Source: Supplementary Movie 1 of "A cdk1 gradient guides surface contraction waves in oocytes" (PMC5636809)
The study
The authors film living oocytes of the bat star (Patiria miniata) going through meiosis, and combine imaging, drugs, physical manipulation and modelling to study cell shape changes that accompany the meiotic divisions and how they are controlled.

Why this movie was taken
It is the basic overview of an oocyte, with no inhibitor treatment mentioned, around the end of meiosis I. Maturation was induced with 1-methyladenine. Single panel: a transmitted light image (grey) in the equatorial plane along the animal-vegetal axis, overlaid with two fluorescence channels shown in false colour: microtubules (red, EB3 reporter) and chromosomes (green, histone H2B reporter). The small meiotic spindle lies at the animal pole, here at the top; the vegetal pole is opposite. The paper does not say what the round bodies inside the cell are. The frame is 220 x 220 µm. The printed clock is mm:ss, from 00:00 to 30:00 over 121 frames (about 15 s apart); what the movie's time zero refers to is not stated.

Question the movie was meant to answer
Does the outline of the oocyte change during this period, and if so where, when and how, relative to the chromosomes and microtubules?

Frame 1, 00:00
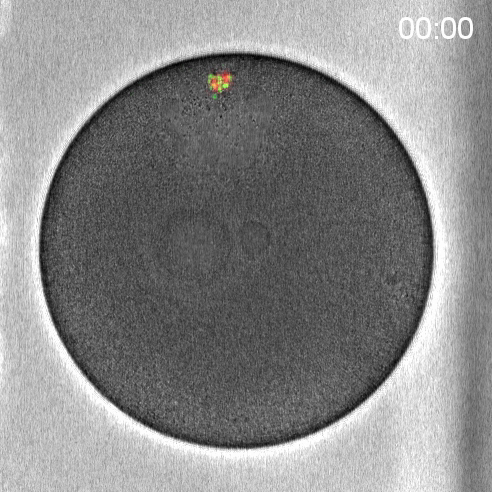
The bat star oocyte is a single cell about 175 µm across that must discard half its chromosomes while keeping nearly all its cytoplasm. 1-Methyladenine has released it from prophase arrest by activating Cdk1-cyclin B, which in starfish breaks down the large nucleus (germinal vesicle) and starts assembly of a small spindle at the animal pole. Normally the spindle anchors end-on to the cortex, anaphase follows as Cdk1 activity falls, and one chromosome set leaves in a tiny polar body. Beneath the membrane lies an actomyosin cortex, whose tension sets cell shape and is regulated by Rho. The experiment asks whether this cortex deforms the whole cell around division, and whether any deformation is timed by the cell cycle or placed by the spindle.

At present the oocyte is still in meiosis I, probably prometaphase: H2B-marked chromosomes lie scattered among EB3-marked microtubules in a cluster about 10 µm wide, without a clear metaphase plate, and one chromosome sits apart on its deeper side. The cluster lies roughly 10 µm below the animal cortex, so the spindle does not yet appear docked. The paler, granule-speckled cytoplasm beneath it is probably mixed with former nuclear contents. The outline is smooth and nearly circular, as expected if cortical tension is uniform, and provides the baseline for any later shape change.

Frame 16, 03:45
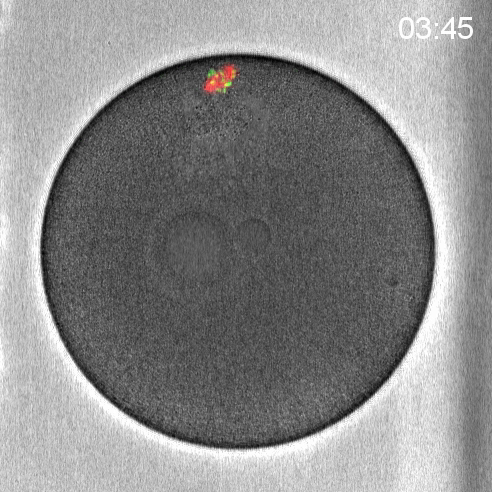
The oocyte is turning its loose microtubule cluster into a bipolar meiosis I spindle. EB3, which binds growing microtubule plus ends, roughly doubles in signal and spreads into two dense masses, and the structure lengthens from about 10–13 to 16–18 µm, so more microtubules are probably growing between two forming poles. Starfish oocytes still carry centrioles in meiosis I, but Mos–MAPK is reported to keep their centrosomes almost inactive (PMC12542822), so the growth need not come from the poles alone. The H2B-marked chromosomes gather between the poles, with some at the spindle's flanks, as expected during congression toward a metaphase plate that is not yet tidy. The stray deeper chromosome touches the cluster by 00:15 and merges with it by 00:45. In starfish a contracting F-actin network carries chromosomes to the spindle (PMC5788506); that or microtubule capture could explain this quick move, and neither is shown here.

The spindle lies obliquely, its outer pole now roughly 4–5 µm from the animal cortex, so it is closer but not clearly anchored end-on. The oocyte's outline stays round: spindle assembly near the cortex has not visibly deformed the cell.

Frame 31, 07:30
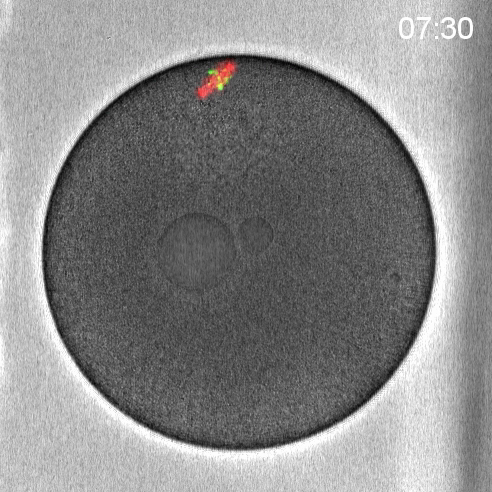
The oocyte is completing its meiosis I spindle and bringing its chromosomes to the equator, an arrangement close to metaphase. The spindle lengthens gradually from about 18 to 23 µm and becomes slimmer, mostly because its inner pole extends deeper into the cytoplasm. Microtubule growth and outward sliding by kinesin-5-type motors probably drive this. The H2B-marked chromosomes now form a ragged band across the middle, as expected when opposing kinetochore pulls balance. They have not split into two sets, so the lengthening is not yet anaphase; Cdk1-cyclin B activity is presumably still high.

The outer pole now lies about 2–3 µm from the animal cortex, and the spindle has turned slightly toward end-on while remaining oblique. Cortical pulling on astral microtubules is one explanation, but none are resolved here and starfish meiotic asters are kept short by Mos–MAPK (PMC12542822), so actin at the cortex could do it instead. The oocyte stays round and the same size, so the spindle's close approach alone has not deformed it, consistent with any contraction awaiting a later cell-cycle signal.

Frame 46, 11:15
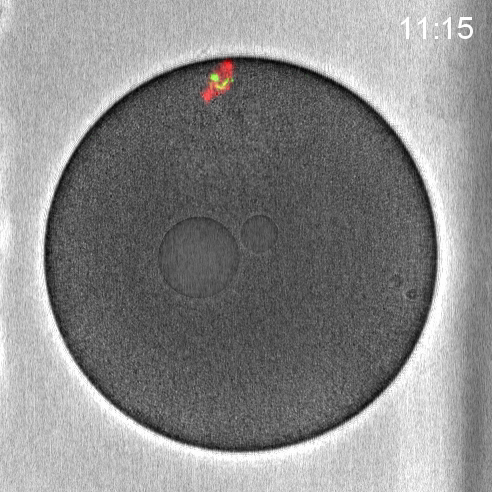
The oocyte is holding in metaphase I while it turns its spindle toward the end-on position needed for a small polar body. The spindle keeps about the same length, roughly 21–23 µm, so its earlier elongation has levelled off, as expected when microtubule growth and sliding are balanced by shortening and inward forces. Instead, it pivots about 10° toward the cortical perpendicular, mostly after 10:00. The outer pole stays within about 2–3 µm of the animal cortex while the inner pole swings, which suggests the outer pole is now tethered. What supplies the torque is not visible. Pulling on astral microtubules is possible, but starfish oocytes keep these short in meiosis through Mos–MAPK and are thought to position the spindle with actin instead (PMC12542822).

The H2B-marked chromosomes shuffle within an uneven equatorial band, with a bright clump at one flank, and have not separated into two sets. Cdk1-cyclin B is therefore probably still high. The oocyte remains round and unchanged in size, so even a closely apposed, rotating spindle has produced no visible cortical contraction.

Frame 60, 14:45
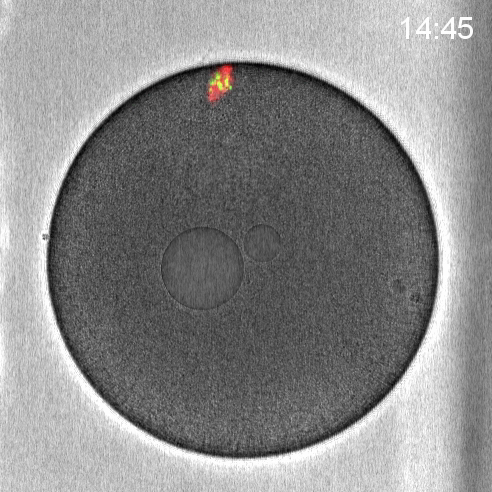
The oocyte continues to swing its spindle upright, but the spindle now shortens from roughly 22 to 19 µm. The outer pole stays within 1–2 µm of the animal cortex while the inner pole moves a further 5–10° toward end-on, which supports the earlier inference of a tethered outer pole. Net microtubule loss would shorten the spindle, and starfish meiosis I spindles do normally shorten as they progress (PMC12542822), although tilting out of the focal plane could account for part of it.

The H2B-marked chromosomes disperse from their uneven band and flank clump into several separate spots spread along the spindle's middle. This could be the start of anaphase I, as cohesin along the chromosome arms is cut, but they do not yet form two sets, so late metaphase remains possible.

The oocyte drifts about 2–3 µm vegetalward as a whole, yet keeps its round outline and diameter. Its two large inclusions shift 1–3 µm further than the outline, while the small flank inclusions lag behind it, so the cytoplasm is slowly circulating or the cell is rolling slightly. If Cdk1-cyclin B activity has begun to fall, the cortex has not yet visibly responded.

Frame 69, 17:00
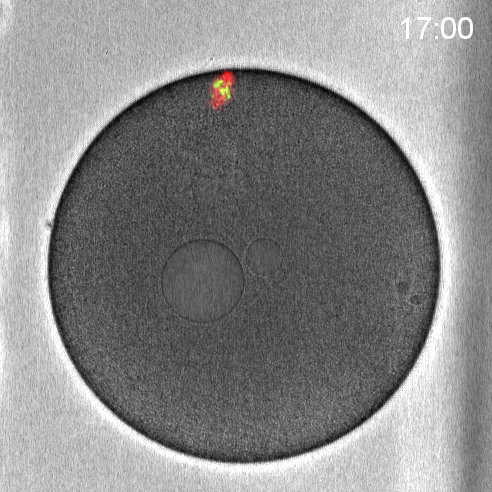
The oocyte still appears to be in late metaphase I, while the slow movement of its cytoplasm continues. The two large round inclusions shift another 2–3 µm toward the vegetal pole relative to the outline, while small inclusions near one flank shift about 2 µm toward the animal pole. The spindle stays at the animal cortex, so simple in-plane rotation does not explain this. Weak cortical tension differences could drive such a loop, though buoyancy or a slight roll of the cell remains possible. The outline is still round and within about 1% of its earlier diameter, so no contraction is established.

The spindle holds at about 18–19 µm and tilts a few degrees closer to end-on, its outer pole still beside the cortex. EB3 is now stronger at that pole and patchier at the inner one, perhaps from focus rather than microtubule loss. The H2B-marked chromosomes spread most along the spindle near 15:45, then cluster again into short streaks near mid-spindle, which weakens the earlier suggestion that their scattering marked anaphase.

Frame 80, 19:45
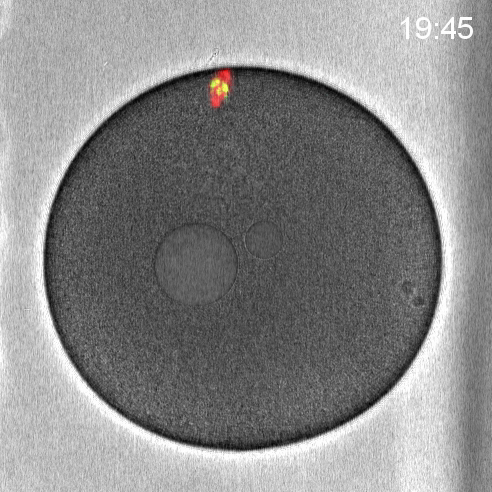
The oocyte makes its first clear shape change: it flattens along the animal-vegetal axis, starting at the vegetal pole. After staying round until about 17:45, its axis shortens by about 4 µm while its equator widens by about 3 µm, roughly as expected at constant volume. From 17:45 to 19:00 the vegetal cortex retreats inward while the animal pole holds almost still, so the contraction starts on the vegetal side; afterwards the whole cell also begins to slide animalward. The large inclusions turn round at about 18:00 and end 7–8 µm nearer the animal pole, moving fastest after 19:15, but those at the flank barely move. Actomyosin tension has therefore probably risen first in the vegetal cortex, driving cytoplasm animalward. Falling Cdk1 could release Rho activation there, but neither is seen.

This flow reverses the earlier inclusion drift, so that drift was probably not the start of this contraction.

The spindle remains about 18 µm long beside the animal cortex. Its H2B-marked chromosomes still form one compact cluster, so the contraction begins far from the spindle and before two chromosome sets can be resolved.

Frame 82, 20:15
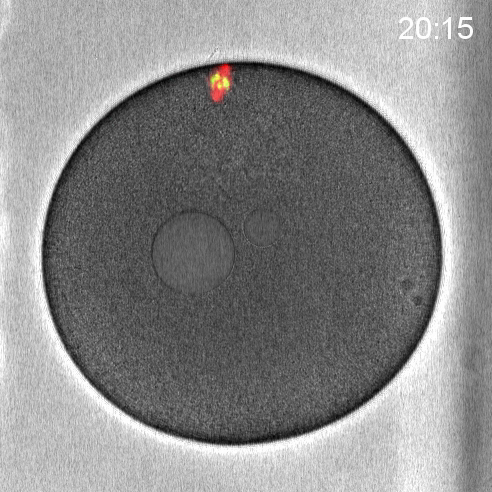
The oocyte keeps squeezing from its vegetal side, driving cytoplasm along its axis toward the animal pole. In 30 seconds the two large inclusions travel 5–6 µm animalward at a steady pace, while the flank inclusions barely move. The vegetal cortex advances by almost 3 µm, but the animal cortex and the cell's centre also move by about 2.5 µm, so most of the outline's motion is the whole oocyte sliding. The axis shortens by less than 1 µm and the equator widens by about 1 µm. Relative to the cell's centre, the large inclusions still gain about 3 µm and the flank inclusions fall back by about 2 µm, so fluid runs animalward through the middle and returns along the side. Higher vegetal than animal cortical tension would produce this pattern, because the cytoplasm cannot be compressed. Rho-driven actomyosin is the likely source, but is not labelled.

The spindle rides outward with the animal cortex, its length about 18 µm, supporting its attachment there. The H2B-marked chromosomes remain one compact cluster, so the contraction grows without resolvable anaphase separation.

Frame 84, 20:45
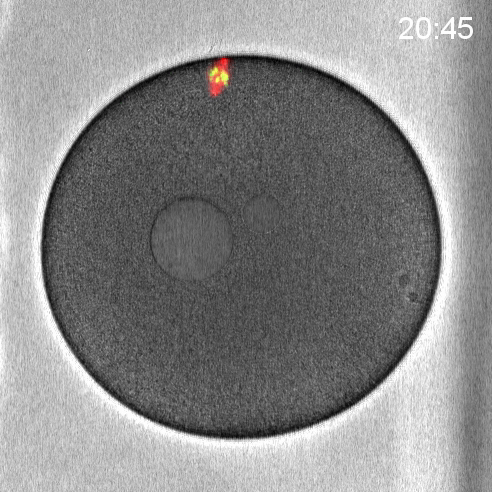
The oocyte keeps streaming its central cytoplasm toward the animal pole, but the flattening has paused. Both poles move animalward by nearly 3 µm in 30 seconds, so the axis and equator stay about 171 and 178 µm long. The large inclusions travel about 6 µm at a steady pace, while the flank inclusions move less than 2 µm and shift slightly inward. Relative to the outline, the centre therefore runs animalward and this flank lags vegetalward. Such a loop points to internal flow, probably because cortical tension differs between the poles. Some of the outline's shift may still be the cell sliding or being pushed in its chamber, so the advance of the vegetal edge alone no longer measures contraction.

The spindle is carried along with the animal cortex at about 17 µm long, its outer pole still against it, so it behaves as an anchored passenger. The H2B-marked chromosomes remain several spots in one mid-spindle cluster, without two separated sets, so visible anaphase has still not begun.

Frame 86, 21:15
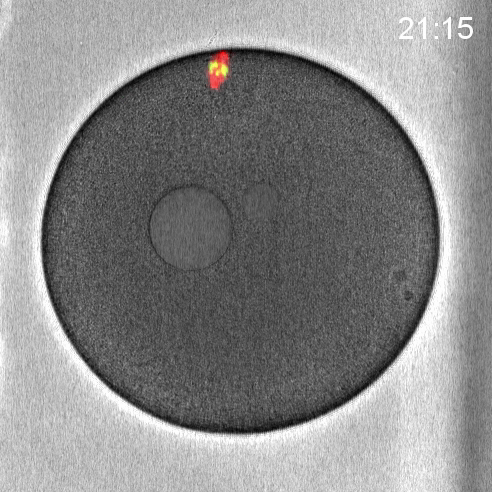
The oocyte has stopped flattening but keeps contracting mainly at its vegetal pole, where the cortex is still flattest. The animal pole moves outward by about 3 µm and the vegetal pole inward by just over 2 µm, mostly because the whole cell slides. The axis gains, and the equator loses, only about 1 µm, close to the measurement limit. The flank inclusions shift about 2 µm toward the interior, more than the cortex beside them, so they are probably being drawn into the return flow. Raised actomyosin tension creeping from the vegetal pole up that side would also narrow the cell, but no separate band of flattening is visible there yet.

The two large inclusions still travel about 5 µm animalward, outpacing the cell's centre by nearly 3 µm, as in the previous 30 seconds, so central flow persists undiminished.

The spindle rides with the animal cortex at about 17–18 µm, and its H2B-marked chromosomes stay in one tight cluster. The contraction is therefore progressing before any visible anaphase separation.

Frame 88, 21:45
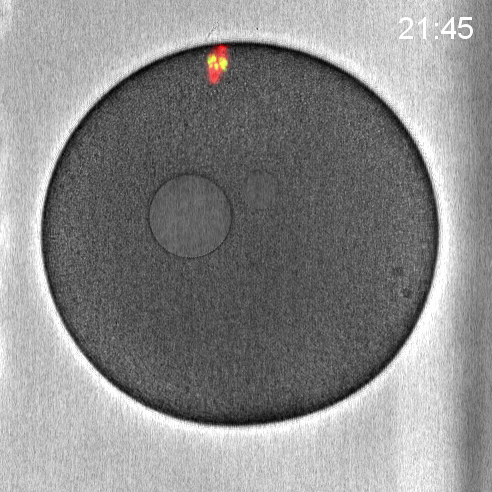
The oocyte keeps driving its cytoplasm toward the animal pole at a steady pace. The two large inclusions travel about 5 µm animalward, while the vegetal pole advances nearly 4 µm and the animal pole moves out about 3 µm. The inclusions lead the cell's centre by about 1.2 µm in each 15 seconds, so the pressure difference between the poles appears to persist, even though the cell's own sliding makes up half of the motion.

Its axis shortens slightly to about 172 µm and its equator stays near 178 µm, so the cell remains flattened. The cortex is still flattest at the vegetal pole, so the contraction has probably not yet moved away from it. The flank inclusions move about 1 µm animalward and less than 1 µm inward, lagging well behind the centre, as expected on the return side of the flow.

The spindle, about 18 µm long, stays anchored at the animal cortex. Its H2B-marked chromosomes form several spots side by side in a slightly narrower band across mid-spindle rather than moving toward opposite poles, so the cell is still aligning them and anaphase separation remains unseen.

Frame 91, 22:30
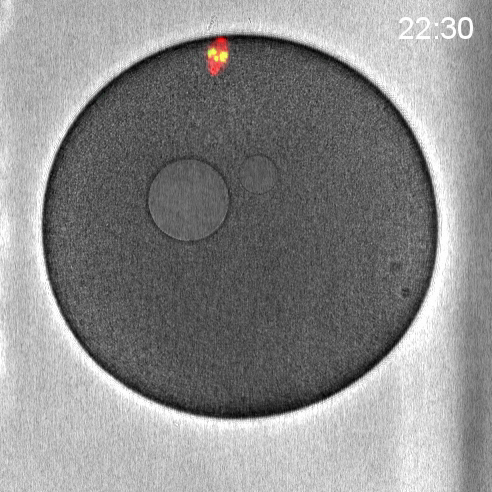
The oocyte keeps pumping its central cytoplasm toward the animal pole, and its contraction now begins to leave the vegetal pole. The large inclusion travels about 7 µm in 45 seconds at a steady pace, while both poles shift only about 3 µm. The inclusions near the flank move less than 2 µm, again indicating shear within the cytoplasm rather than sliding alone.

The vegetal pole's advance slows after 22:15, while the cortex below the flank inclusions draws inward and looks straighter. A band of raised actomyosin tension leaving the vegetal pole could produce this shift, though sliding or a slight roll of the cell may contribute. The axis stays near 172 µm and the equator narrows by about 1 µm at most, so this is mainly redistribution.

The roughly 17–18 µm spindle still rides with the animal cortex. Its H2B-marked chromosomes draw closer together in a band at mid-spindle, without visible anaphase separation, so the metaphase plate is still tightening.

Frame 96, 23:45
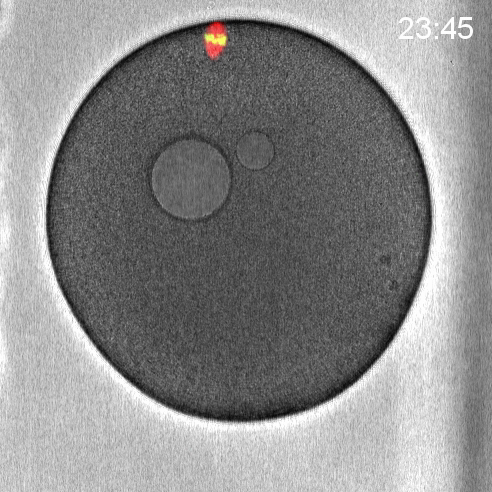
The oocyte has switched from flattening to elongating, as its contraction moves off the vegetal pole into the flanks. The axis lengthens from about 171 to 179 µm and the equator narrows from 176 to 172 µm, as expected at constant volume. The vegetal pole holds still until about 23:15, then bulges back by 1–2 µm while the animal pole keeps advancing. Both vegetal-side flanks draw inward, now carrying the flank inclusions 5 µm toward the interior. Sliding alone cannot do this, so a travelling band of actomyosin tension, with relaxation behind it, is strongly supported. Rho activity probably follows Cdk1 inactivation, which may reach the animal side later because former nuclear contents hold more Cdk1-cyclin B there.

The large inclusions move 9–11 µm animalward but slow after 23:15, consistent with falling vegetal pressure.

The spindle, still about 17 µm, rides outward with the animal cortex and turns several degrees closer to end-on. Its H2B-marked chromosomes tighten into a band across the middle, so the wave is well advanced before visible anaphase separation.

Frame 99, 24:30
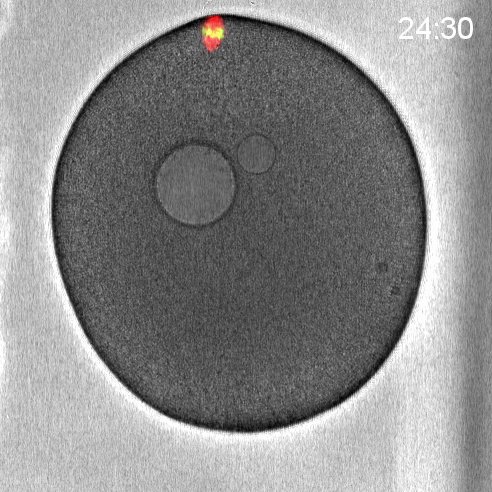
The oocyte's contraction has reached its equator, and the flow toward the animal pole has stopped and is just beginning to reverse. The cell keeps elongating: its axis grows from about 180 to 185 µm while its equator narrows from 172 to 168 µm. The flattest cortex now lies just vegetal of the equator, and behind it the vegetal pole re-expands by about 5 µm, consistent with its cortex relaxing. The large and flank inclusions drift 2–3 µm vegetalward, mostly after 24:00, but the cell's centre shifts about 2 µm the same way, so the large inclusions gain only about 1 µm on it. In a flow study of this species, the return flow was attributed to relaxation at the vegetal end rather than squeezing from the animal end (PMC6264906), which fits this order.

The animal pole advances about 2 µm, mostly before 24:15. The cortex beside the spindle then flattens, leaving the pole blunt and cone-shaped by 24:30. Actomyosin tension converging around a softer or spindle-anchored patch could make this peak, which may prepare polar body emission.

The spindle remains about 17 µm long and sits in that peak. Its H2B-marked chromosomes still form one band across mid-spindle, so the wave passes the equator before visible anaphase separation.

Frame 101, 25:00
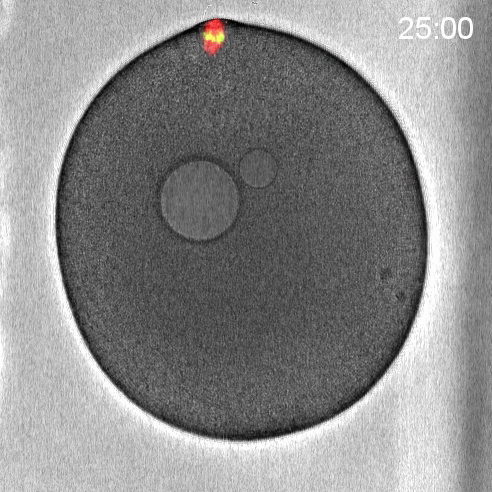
The oocyte's contraction is now crossing its equator while its animal pole sharpens into a peak, and cytoplasm streams back toward the vegetal pole. The two large inclusions travel 6–7 µm vegetalward, faster after 24:45, whereas the flank inclusions move about 3 µm. The animal pole retreats about 2 µm and the vegetal pole advances about 3–4 µm, so sliding contributes, but the large inclusions clearly outrun the outline. The vegetal-side flank rounds out again, supporting relaxation behind the wave, which would draw fluid back that way. The equator narrows by a further 1–2 µm, its narrowest of the wave so far, while elongation nearly stops at roughly 185–188 by 166 µm, as expected with the band at the equator.

The cortex beside the spindle draws in 3–4 µm, more than the tip, sharpening the blunt cone into a peak with slightly concave shoulders. Actomyosin tightening around a softer patch would do this; a tip held out by the spindle remains possible.

The spindle stays about 17 µm long inside the peak. Its H2B-marked chromosomes gather into bright spots side by side across mid-spindle, not toward opposite poles, so the animal cap is deforming before visible anaphase separation.

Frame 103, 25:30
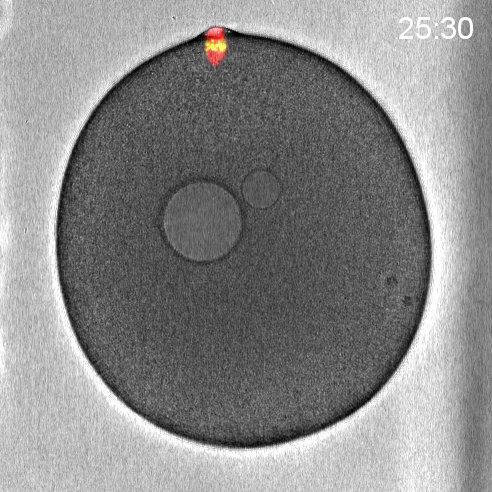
The oocyte's contraction wave has moved onto its animal half, where the cap tightens around the spindle while the rest of the cell relaxes. The cortex beside the spindle retreats 4–5 µm vegetalward but the tip only 3–4 µm, so the broad peak narrows into a small bump with concave shoulders. Tightening of the surrounding cortex, or the tip being held or pushed out locally by actin or the spindle, would do this, probably shaping the future polar body site, although no neck has pinched in.

Cytoplasm flows vegetalward faster: the large inclusions move about 9 µm, against 3–4 µm for the poles. The flank inclusions travel less, and shift 2–3 µm outward as that side bulges. The equator widens by about 1.5 µm, supporting recovery behind the wave, and this relaxing vegetal side probably draws the fluid back.

The spindle, 17–18 µm long, fills the bump and lies nearly end-on. Its H2B-marked chromosomes remain one band about 6 µm deep along the axis, hardly deeper than before and without two sets, so the bump forms while the cell still looks to be in metaphase.

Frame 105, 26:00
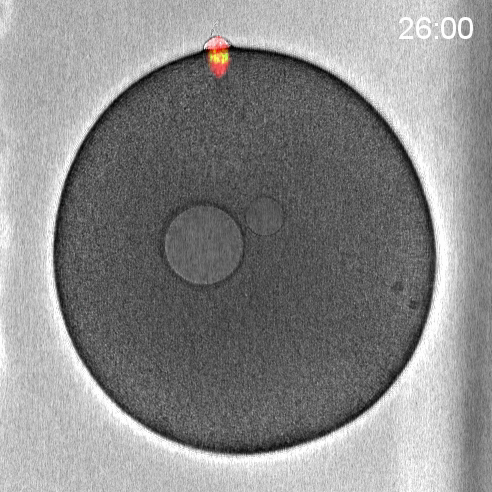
The oocyte is turning the animal peak into a distinct small dome, probably the start of polar body I, as the contraction wave closes around it. The surrounding cortex retreats about 6 µm vegetalward but the tip only 4–5 µm, so the concave shoulders collapse into a sharp boundary around a dome roughly 12 µm wide and 5 µm high. Pressure from the wave is calculated to be far too weak to push out a polar body, and actin accumulates at the site (PMC6264906), so local actin polymerisation probably makes the dome; actin is not labelled here. The dome looks pale, so granules are probably excluded from it. It is not yet pinched off.

The large inclusions travel 10–12 µm vegetalward at a steady pace, while the vegetal pole advances only 3 µm. The equator widens by about 3 µm and the flank inclusions shift outward: the main body is rounding up as tension relaxes behind the wave.

The spindle's outer half fills the dome, and its length reaches nearly 19 µm. Its H2B-marked chromosomes stay just below the dome's base and deepen slightly from about 6 to 7 µm along the axis, compatible with early anaphase I but without two resolved sets. Bulging therefore precedes visible chromosome delivery.

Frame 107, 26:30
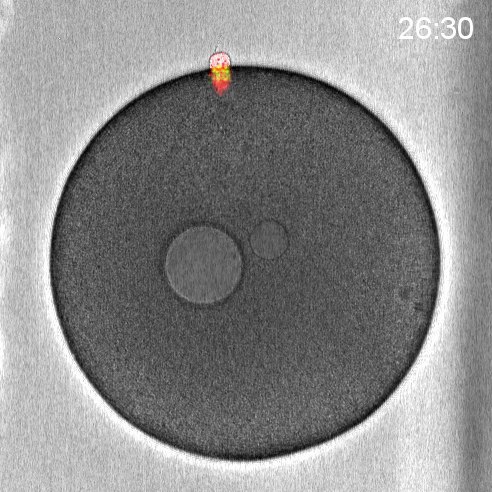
The oocyte passes through a nearly round shape as its contraction wave moves onto the animal cap, while the cortex around the spindle tightens the polar body bud. The main body shortens from about 181 to 177 µm and widens from 171 to nearly 175 µm. The animal cortex retreats 7–8 µm and the vegetal pole advances only 3 µm, so the cap is now the part being drawn in. The large inclusions move 9–11 µm vegetalward, slightly slower after 26:15, so the pressure difference is probably easing.

The bud changes from a low dome into a steep-sided knob, narrowing from about 12 to 9–10 µm and rising from 5 to 7 µm. Actin growth beneath its membrane and an actomyosin ring starting to close at its base could do this together, but no complete neck is visible.

The spindle keeps nearly the same length, about 19 µm, its outer half inside the bud. Its H2B-marked chromosomes stretch at 26:15 into streaks about 8 µm deep along the axis and by 26:30 hint at two rows 3–4 µm apart, so anaphase I has probably begun, yet both rows remain below the bud's base. Bud narrowing therefore still precedes chromosome delivery.

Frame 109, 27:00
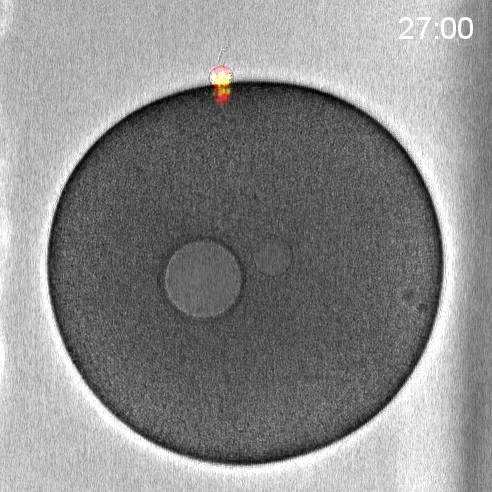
The oocyte now delivers one chromosome set into its polar body bud as anaphase I becomes unmistakable. The two H2B-marked rows, clearly resolved by 26:45, move from about 3–4 to 5 µm apart by 27:00. The outer set passes into the bud while the inner remains just below its base, although the bright transmitted background exaggerates the outer set's intensity. The EB3-marked spindle does not lengthen, staying near 18–19 µm, so kinetochore microtubule shortening is a likelier driver than pole separation, as reported for starfish meiosis I (PMC12542822). The animal cortex also slips about 3 µm past the spindle, helping the bud enclose the outer set.

The bud becomes rounder, about 10 µm wide and 8 µm high, with a narrower base, probably an actomyosin ring starting to close.

The main body flattens again, to about 173 by 177 µm, because the animal cortex keeps drawing in by about 6 µm while the vegetal pole advances only 2 µm. Tension is therefore probably now highest on the animal side. The large inclusions travel 6–8 µm vegetalward, slowing after 26:45, so the flow is easing.

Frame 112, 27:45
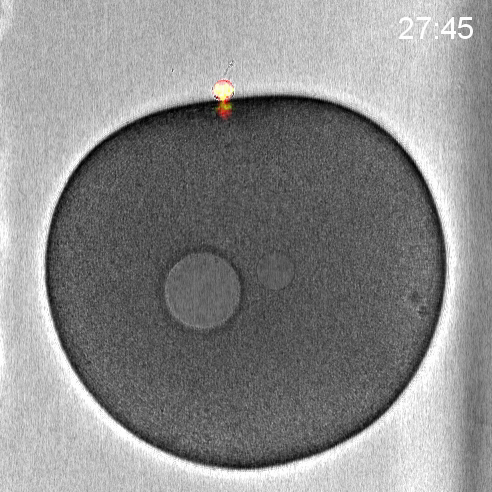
The oocyte is closing off its first polar body while the end of the contraction wave flattens the animal cap. The bud rounds into a near-sphere about 10 µm wide and high, and its base narrows to a short neck about 4 µm across, still threaded by EB3-marked microtubules. An actomyosin ring is probably constricting there, since blocking myosin II in this species leaves the polar body without a pinched neck (PMC6264906), but separation is not complete. The H2B-marked sets move steadily from about 5 to 6–7 µm apart. One now lies fully inside the bud and the other 2–3 µm beneath the neck, so the divide falls between them.

The cortex around the bud draws in about 6 µm and becomes almost straight, while the vegetal pole advances about 2 µm. The axis shortens to about 169 µm and the equator widens to 179 µm, so animal tension is probably still high. The large inclusions travel 5–6 µm vegetalward, slowing after 27:30 and outrunning the cell's centre by only 2–3 µm, so internal flow is now subsiding.

